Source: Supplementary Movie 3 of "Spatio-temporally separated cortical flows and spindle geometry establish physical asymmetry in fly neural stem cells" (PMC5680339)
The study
The authors use live imaging, photoconversion, laser cutting and nanobody experiments in neuroblasts (neural stem cells) of the third-instar fly larval brain, to ask how non-muscle Myosin II behaves at the cell cortex during mitosis and how sibling cells of different size arise.

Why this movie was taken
It is one of a set in which Myosin is marked in one chosen part of the cortex (apical, basal or lateral) and then followed. Here, an isolated wild-type neuroblast in primary culture expresses Zip::mDendra2, the Myosin heavy chain fused to a protein that changes from green to red emission when irradiated at 405 nm. Myosin was converted on the basal cortex in early anaphase; the purple box, at the bottom of the cell, marks the converted region. Left: unconverted Myosin (white). Middle: converted Myosin (white). Right: merge, unconverted green and converted red. One frame every 10 s, printed clock 0 to 100 s. Scale bar 5 µm.

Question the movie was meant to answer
What happens to the Myosin that was on the basal cortex as the cell goes on dividing?

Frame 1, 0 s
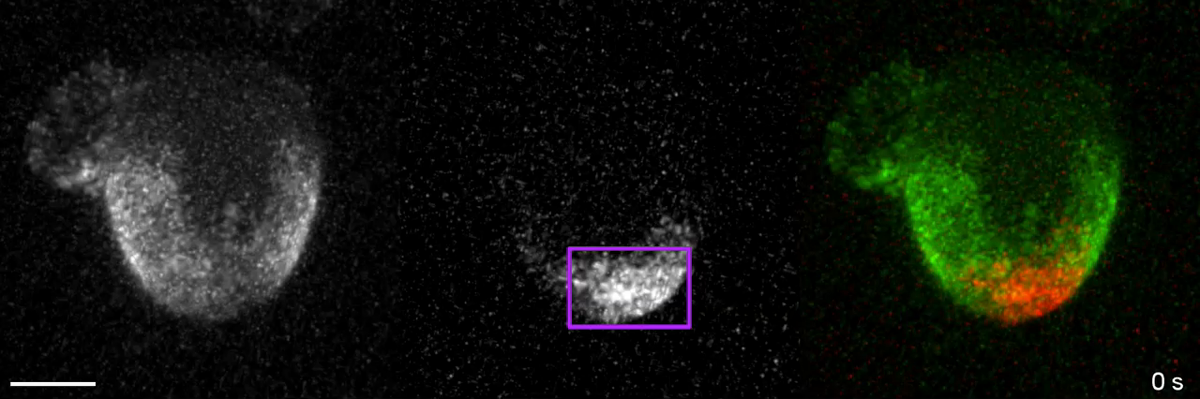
The neuroblast is in early anaphase and already asymmetric: Myosin II has largely left the apical cortex but still lines the lateral and basal cortex. Unconverted Zip accordingly forms a deep cup, with only faint signal over the apical dome. The cell has not yet furrowed, and its basal end, the future small ganglion mother cell, is a tapered cap.

Myosin II assembles into bipolar filaments that pull on cortical actin, so where it sits sets local stiffness and contraction. From other work, active Myosin is first enriched apically in early mitosis through Pins and Rho kinase, then Pins recruits Protein kinase N, which shuts it down there (PMC5831766), so in anaphase it flows off the apical cortex before the basal cortex clears (PMC10331462). Spindle-derived signals acting through Rho help focus it into a basally shifted furrow. The softened apical cortex can then expand under internal pressure while the basal side stays restrained.

Conversion gives the basal pool its own identity. Converted Zip is concentrated in the basal cap, skewed to one side, with a weaker trail up the flanks beyond the box, perhaps from stray conversion or early movement; one frame cannot tell which. The pool could now stay basal, detach into the cytoplasm, or travel along the cortex toward the furrow. The smaller attached cell also expresses Zip and is probably an earlier daughter.

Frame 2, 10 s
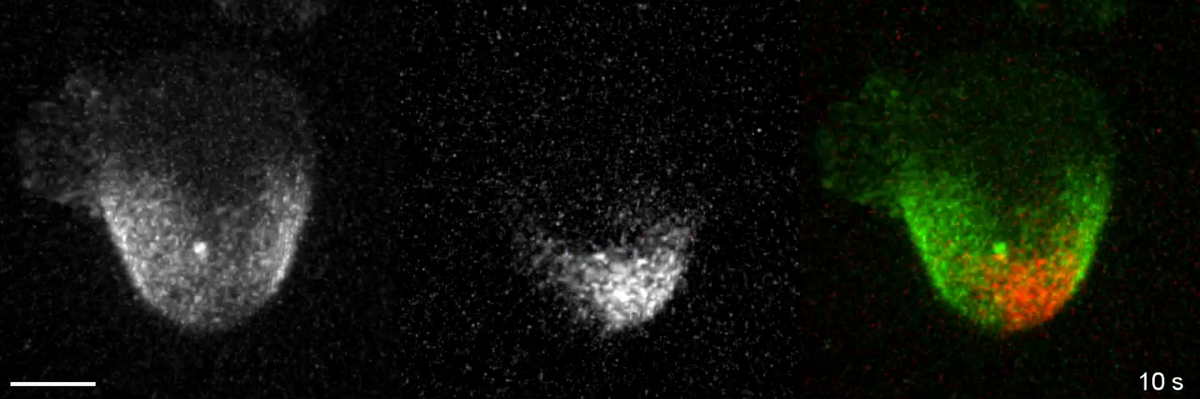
The neuroblast is still clearing Myosin from its apical side and is lengthening slightly along the apical-basal axis. The rim of the unconverted Zip cup has dropped on both flanks, leaving the upper lateral cortex dimmer, while the lower flanks stay bright and straighten into a more tapered basal half. No furrow has formed. This fits an apical cortex that relaxes and yields to internal pressure while Myosin restrains the flanks below, though tension is not measured here.

The basal pool has mostly stayed put. Converted Zip still reaches the basal tip, but it is spread over a somewhat taller patch, with more signal toward the cell middle and up one flank. Cortical flow could be starting, but stretching of the basal cap or exchange through the cytoplasm would look similar over 10 s. Basal clearing therefore seems to lag behind apical clearing.

A compact, mostly unconverted Zip spot has appeared above the pool, possibly an aggregate; one frame cannot assign it a role.

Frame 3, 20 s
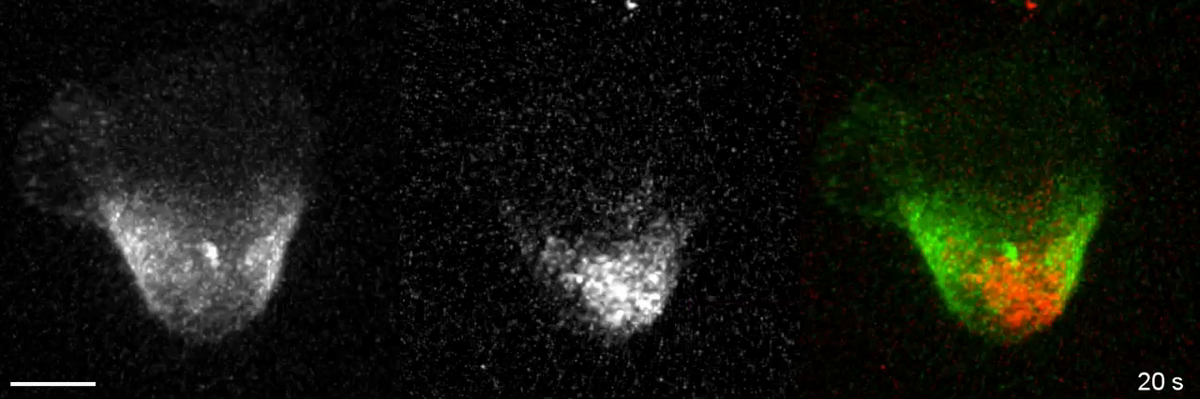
The neuroblast is now concentrating Myosin pull in its basal half. The upper rim of unconverted Zip has dropped again, and the flanks below it are brighter and have drawn inward, turning the rounded cup into a straight-sided cone beneath a wide, Myosin-poor dome. Contracting flanks could narrow this half and push cytoplasm toward the softer apical side, though the basal tip has also moved slightly outward. There is still no inward notch, so this is tapering before a furrow.

The basal pool is still mostly in the basal half, but the extreme tip is dimmer than the flanks in unconverted Zip, and converted Zip is now strongest just above it. Converted signal also mixes more with unconverted Zip along one flank. This may be the first hint of basal clearing toward the future furrow; cap stretching or reshaping could produce the same pattern.

The compact Zip spot persists and has elongated, so it is a real structure, still unidentified.

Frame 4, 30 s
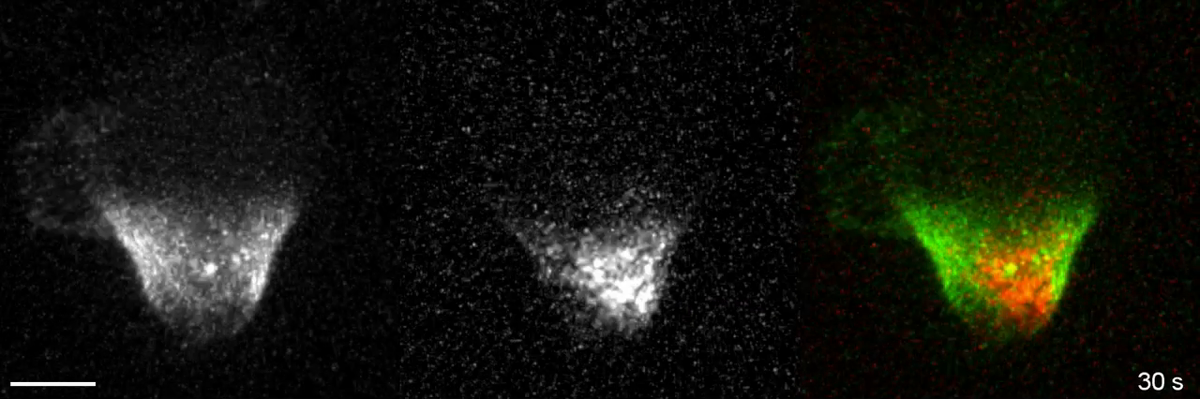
The neuroblast is now clearing Myosin from its basal pole, while the flanks above become the main Myosin-rich zone. The tip has dimmed in both unconverted and converted Zip, and the strongest converted signal sits higher. Both the lower and upper edges of the converted pool have shifted apically by roughly half a micrometre. Stretching of the cap should not pull the lower edge off the tip, so this strengthens the case for cortical flow toward the future furrow, although release at the tip with rebinding higher up remains possible.

The flanks have narrowed further and one is becoming slightly concave, probably the first inward bend of the furrow. Contraction there could draw cortex from the weakening pole, though causation is not shown.

Many fine Zip puncta now dot the basal half, perhaps Myosin clusters. The compact spot is rounder, lies lower and overlaps converted Zip, so it does not follow the pool's apical shift; mixed content and projection overlap cannot be separated.

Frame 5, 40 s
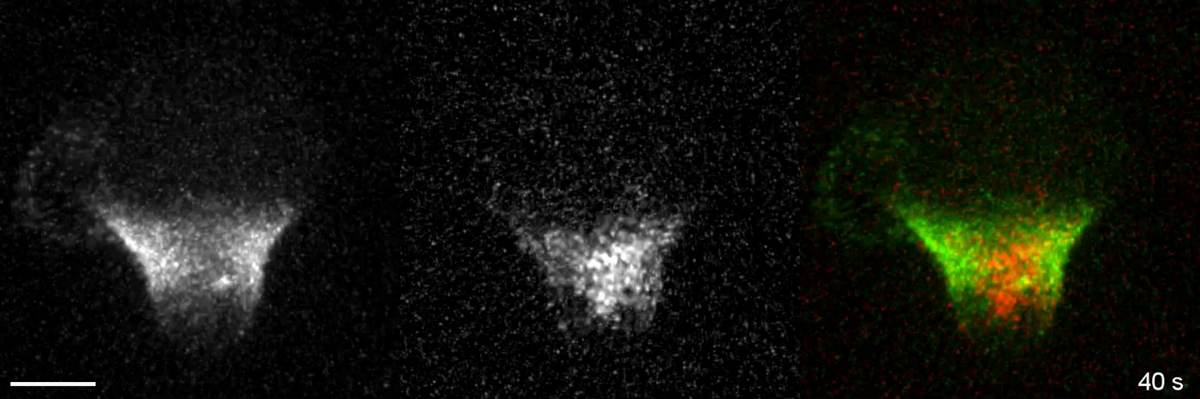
The neuroblast is now bending inward on both flanks, the first clear furrow, as Myosin gathers into a broad band below the apical dome. Both sides have become concave, and unconverted Zip is bright along them but has faded from the basal portion, which is becoming a blunt, Myosin-poor bud. The band's apical edge has moved down only a little, so most narrowing of the Myosin zone now comes from its basal side.

The basal pool is following the same clearing. Converted Zip has thinned near the pole and along the lower flank where it was densest, and now mixes more with unconverted Zip in the upper band. This favours cortical flow toward the furrow, although some clumps lag basally, and local loss with rebinding would look similar. The pool's centre has also shifted sideways toward the midline, so its movement is not purely apical.

The compact spot, if the same one, has moved further basally, against the pool, so it is a poor marker of cortical flow.

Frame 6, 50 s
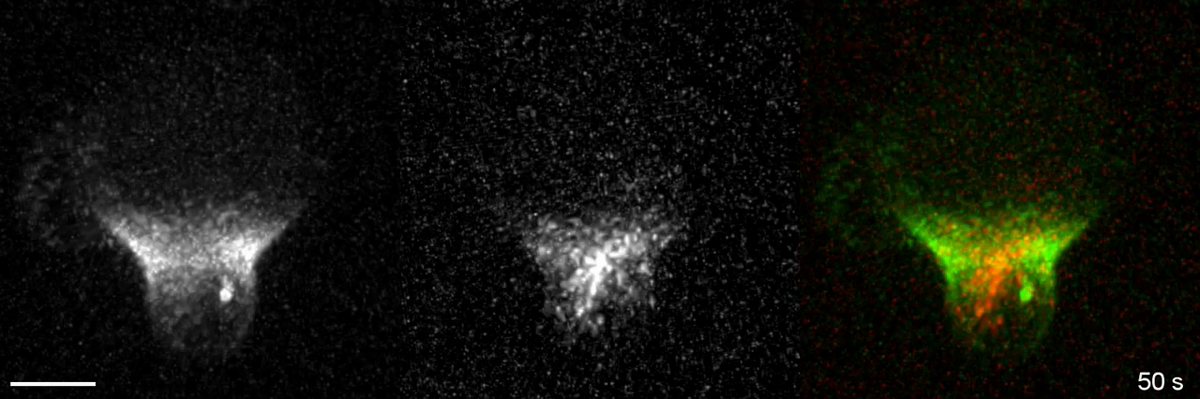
The neuroblast is sharpening its furrow while the basal cortex keeps losing Myosin. Unconverted Zip now forms a more compact band across the neck, leaving only a thin, dim outline around the bud below. The cone has become a rounded, straighter-walled pouch, mainly because cortex just below the band has drawn in by roughly half a micrometre while the rest of the bud has kept a width of about 6 to 7 µm. The bud is therefore not clearly swelling in this step; the Myosin-poor cortex there may be softer, but contraction above is what visibly reshapes it. Basal clearing still trails apical clearing, which left the dome Myosin-poor first.

The basal pool is reorganising from a broad patch into streaks that meet near the band. Converted Zip mixes more with unconverted Zip along one side of the band, but a tail still reaches toward the pole. Streaks running along the division axis are what flow toward a furrow could produce, though cortical stretching or folding could also align them. Delivery to the furrow is thus under way but incomplete.

The compact spot is brighter and now mostly unconverted Zip, so its earlier overlap with converted Zip was probably projection. It stays in the bud as the band forms above.

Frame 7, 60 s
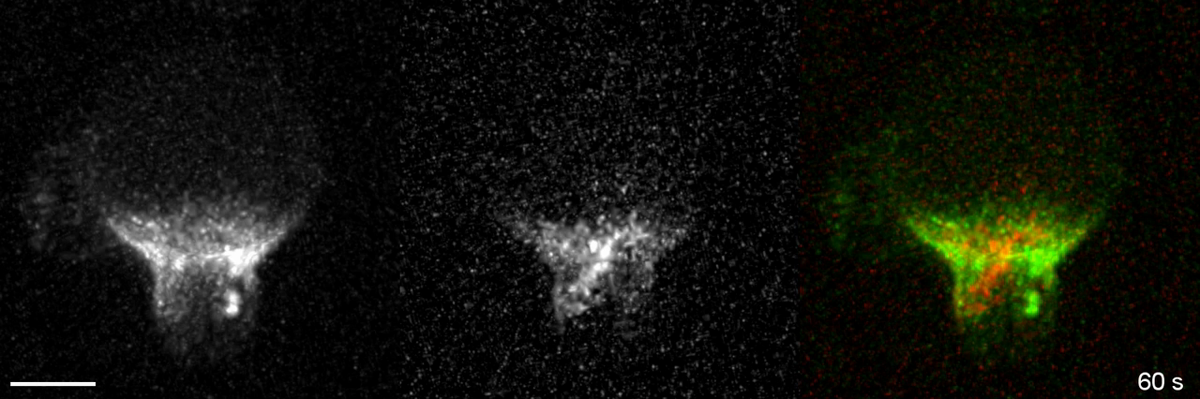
The neuroblast is now tightening its Myosin band into something like a contractile ring. Unconverted Zip has condensed from a diffuse belt into a narrower zone with fine bright lines arcing between the flanks, as a ring's near or far side would look in projection, and the neck is slightly narrower. The bud has not clearly swollen; its tip is very faint and thin Zip streaks run from it toward the neck, consistent with flow or with cortical wrinkles.

The basal pool is emptying unevenly. Converted Zip has thinned near the pole and along one side of the bud, while the rest forms an oblique track from the opposite side of the bud into the band, where it spreads toward both flanks. This continuity favours cortical transport toward the furrow, probably drawn by contraction there, though local loss and rebinding could contribute.

The compact spot now appears as two mostly unconverted Zip clumps in the bud, perhaps an aggregate splitting, and still outside the ring.

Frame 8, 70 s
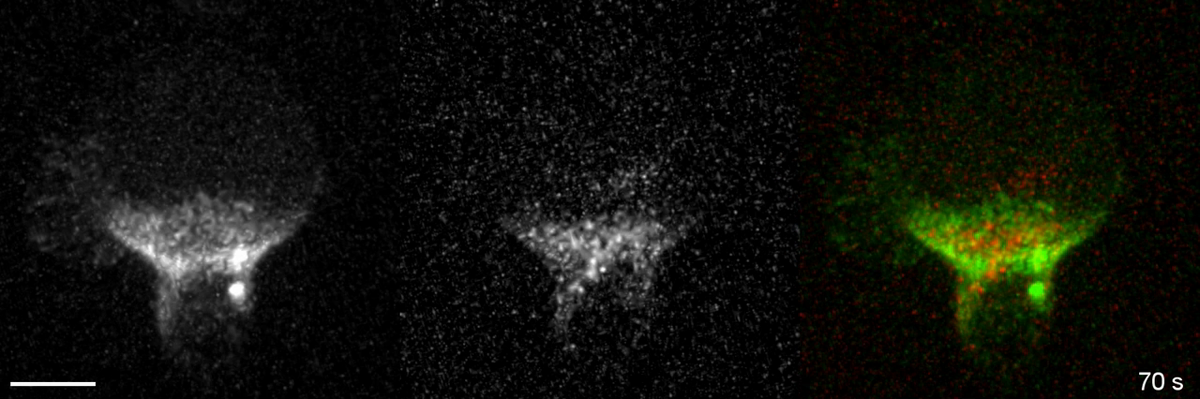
The neuroblast has now moved most of its remaining basal Myosin into the furrow region. Converted Zip has largely left the bud interior: the oblique track has shortened to a few clumps just below the neck and a thin trail down one flank, while converted puncta spread across the band and mix with unconverted Zip. A track that shortens from its basal end and stays joined to the band fits cortical flow, although loss in the bud with rebinding above cannot be excluded.

The neck has narrowed slightly, so contraction continues. The line of unconverted Zip between the two furrow edges persists at the neck, so the ring-like arrangement was not a one-frame event, but a broader, punctate network now lies just apical of it. The small group of converted puncta higher up, above the band, is clearer than before; a weaker signal has been there since the first 20 s, so it may mix early spread of converted Zip with new arrivals.

One Zip clump remains in the bud as a compact sphere and has moved about 1 µm back toward the neck, reversing its earlier basal drift. Its partner may have merged with it; the bright spot at the neck was already there at 50 and 60 s and need not be the missing clump.

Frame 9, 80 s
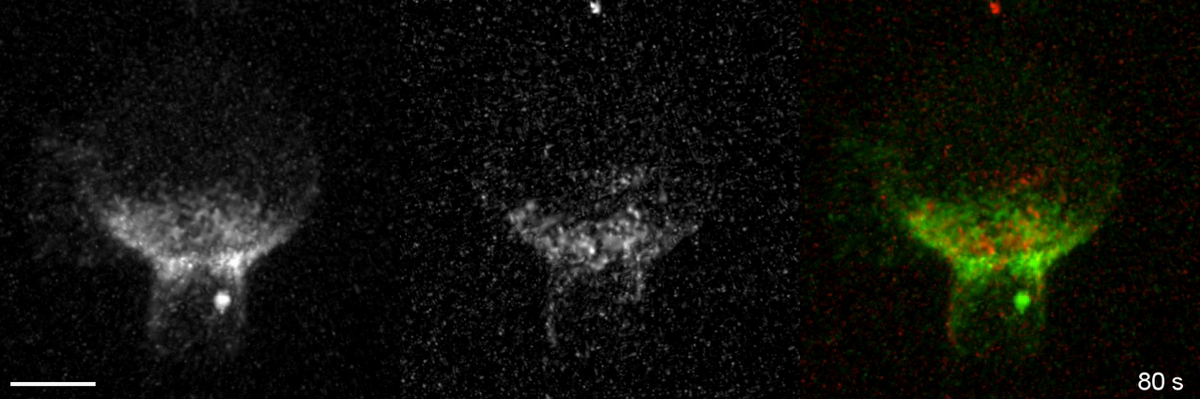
The neuroblast has now delivered nearly all of its visible basal Myosin to the furrow region. The clumps of converted Zip just below the neck are gone, leaving a thin trail on each bud wall, while converted puncta spread across the band to both flanks, including a new clump at one edge. Losing the lower part of the track while the band stays populated again fits cortical flow, though turnover could add to it.

Most converted Zip now lies about 1 µm apical of the narrowest point, where unconverted Zip is brightest. The converted patch higher up persists, and unconverted Zip has begun to creep up the flanks above the band, so some Myosin has probably spread past the furrow.

The bud has shifted sideways rather than expanded: one wall moved outward by a few tenths of a micrometre and the opposite wall moved inward, leaving it about 6 µm wide. The neck has narrowed only a little, so contraction is slow in this step and there is no sign yet that the Myosin-poor basal cortex is ballooning. The compact Zip sphere remains in the bud and drifts basally.

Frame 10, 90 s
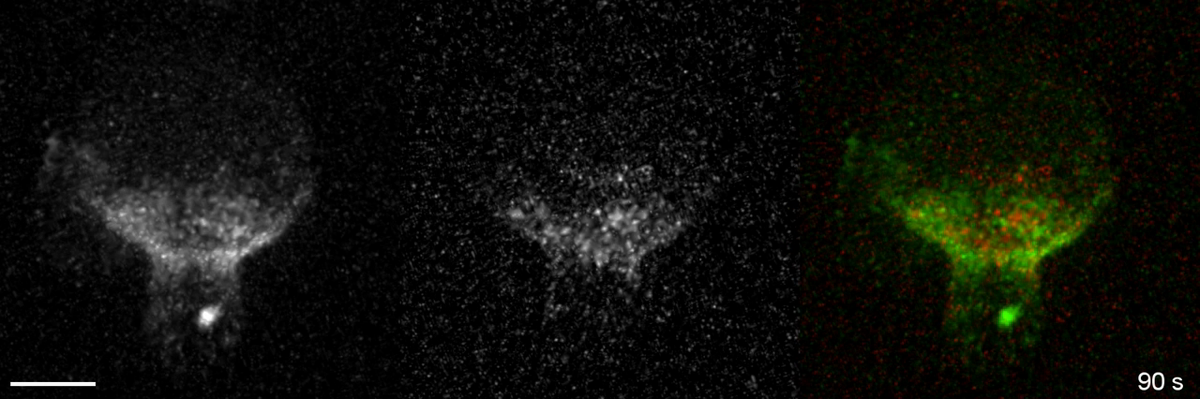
The neuroblast has almost finished clearing basal Myosin, and Myosin is now spreading apically from the furrow onto the large daughter's flanks. The trails of converted Zip on the bud walls have faded to scattered puncta close to background. Above the neck, converted Zip persists as a wide field of clusters mixed with unconverted Zip, with a denser group off-centre. Retention here fits delivery by cortical flow, although bleaching or turnover could also dim the last trails.

The upper edge of unconverted Zip has advanced apically by roughly 0.5 to 0.9 µm, and the higher converted patch now joins the band. Apical clearing has thus begun to reverse. Myosin could be moving along the cortex or rebinding from the cytoplasm; bending of the flanks and a small apical shift of the neck could exaggerate the advance in projection.

The neck has narrowed only marginally. Unconverted Zip there has become dimmer and more even but still marks a line between the furrow edges, so the ring-like band persists while the field above it loosens.

The compact Zip body has moved about 1 µm basally and stretched, with a short tail toward the neck. It is therefore deformable or clustered, and again moves opposite to the cortical pool.

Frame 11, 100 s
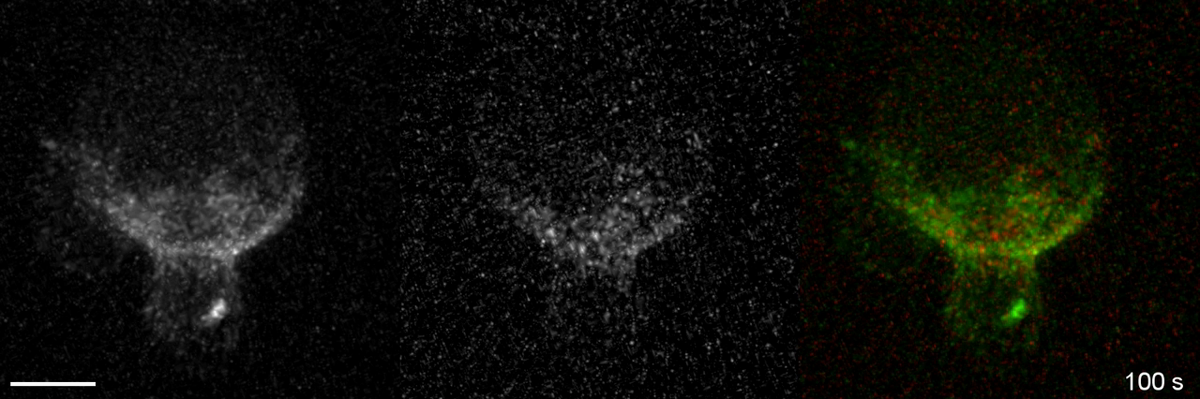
The neuroblast is keeping a line of Myosin at the neck, probably an early contractile ring, while Myosin returns to the lateral cortex of the large daughter. Unconverted Zip runs as a thin, gently curved band between the two furrow edges; it has persisted since 60 s and stands out now because the field just above it has dimmed. The neck is only slightly narrower, a little over 5 µm, so cytokinesis is far from complete.

Higher on the flanks unconverted Zip has brightened again, on one side advancing by more than 1 µm in this step. Because the neck dims while the flanks brighten, bleaching cannot explain the change. This is probably re-entry into cortex cleared earlier, by spread along the cortex or rebinding from the cytoplasm, though rounding of the flanks may add to it in projection.

The basal pool has almost entirely left the bud. Its wall trails are near background, while converted Zip clusters mix with unconverted Zip along the neck and the adjacent apical flanks. Across the movie, basal Myosin dimmed from the pole upward and gathered at the furrow, best explained by cortical flow, with turnover possibly contributing. Some converted Zip shares in the apical spread.

The compact Zip body is now lobed and has shifted slightly sideways and apically, so its basal drift was not sustained.

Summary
The neuroblast divides unequally by removing Myosin II from its two poles at different times. Where Myosin leaves, the cortex probably softens and yields to internal pressure; where it stays, it restrains and contracts. At 0 s Zip had mostly left the apical dome but still lined the flanks and basal cap. By 20 s the apical clearing had gone further and the basal half had tapered, and at 30 s the basal pole began to lose Zip too. Both flanks bent inward by 40 s, and Zip gathered in a band between the two Myosin-poor ends. The basal end, the future ganglion mother cell, changed from a cone to a blunt, straight-walled pouch by 50 s and then stayed about 6 to 7 µm wide, so no later swelling is seen. Delayed basal clearing may thus limit the small daughter's growth, though this movie does not test that. A line of Zip appeared across the neck by 60 s and persisted to 100 s, probably an early contractile ring, with a neck still over 5 µm wide. From about 80 s Zip also spread back up the large daughter's flanks, partly reversing the apical clearing.

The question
The basal Myosin leaves the pole and gathers at the furrow and the cortex just apical of it. Converted Zip filled the basal cap at 0 s, shifted apically by 30 s, formed streaks joining the forming band at 50 s, lay mainly at and above the neck at 80 s, and was near background in the bud at 100 s. The share of converted signal in the basal end fell from about 60% to 10%. The ratio of bud to band signal also fell steeply, which uniform bleaching or display scaling would not produce. The lower edge retreating while the band stayed populated favours apically directed cortical flow. In a companion movie, laterally converted Myosin stays confined as it moves to the furrow, whereas a converted membrane marker spreads over the cell, so membrane mixing alone is a poor explanation. Yet in another companion movie apically converted Zip spreads over much of the cell within 20 s, so exchange or diffusion is not negligible. This movie answers the mechanism only partly: release with rebinding and changing cell shape could contribute, and 10 s intervals do not securely track individual clusters.

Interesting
First, a compact, mostly unconverted Zip body stays in the bud from 50 to 100 s while cortical Zip leaves. It moves back and forth by about 1 µm, so it does not follow the cortical pool. It could be an aggregate or a vesicle-associated cluster uncoupled from cortical flow; its persistence is clear, its identity unknown. Co-imaging actin, membrane and endogenously tagged Zip in three dimensions would help.

Second, Zip of both kinds spreads apical of the neck from 80 to 100 s. The unconverted edge advances by 1 to 2 µm, more than the neck itself shifts, and the upper flanks brighten while the neck dims. Myosin may overshoot the furrow or re-enter the apical cortex. A companion cell with apically converted Zip shows a similar late spread, so I am fairly sure it happens, less so of its cause; a faint converted patch lay above the band from the first 20 s, and projection of curved cortex could exaggerate the advance. Converting Zip at the furrow itself would test this.

Third, converted Zip forms axial streaks around 50 to 60 s. Flow could align filaments, or the cortex could wrinkle; confidence is low. Faster imaging with F-actin and membrane markers, with or without Rho-kinase inhibition, could separate these.

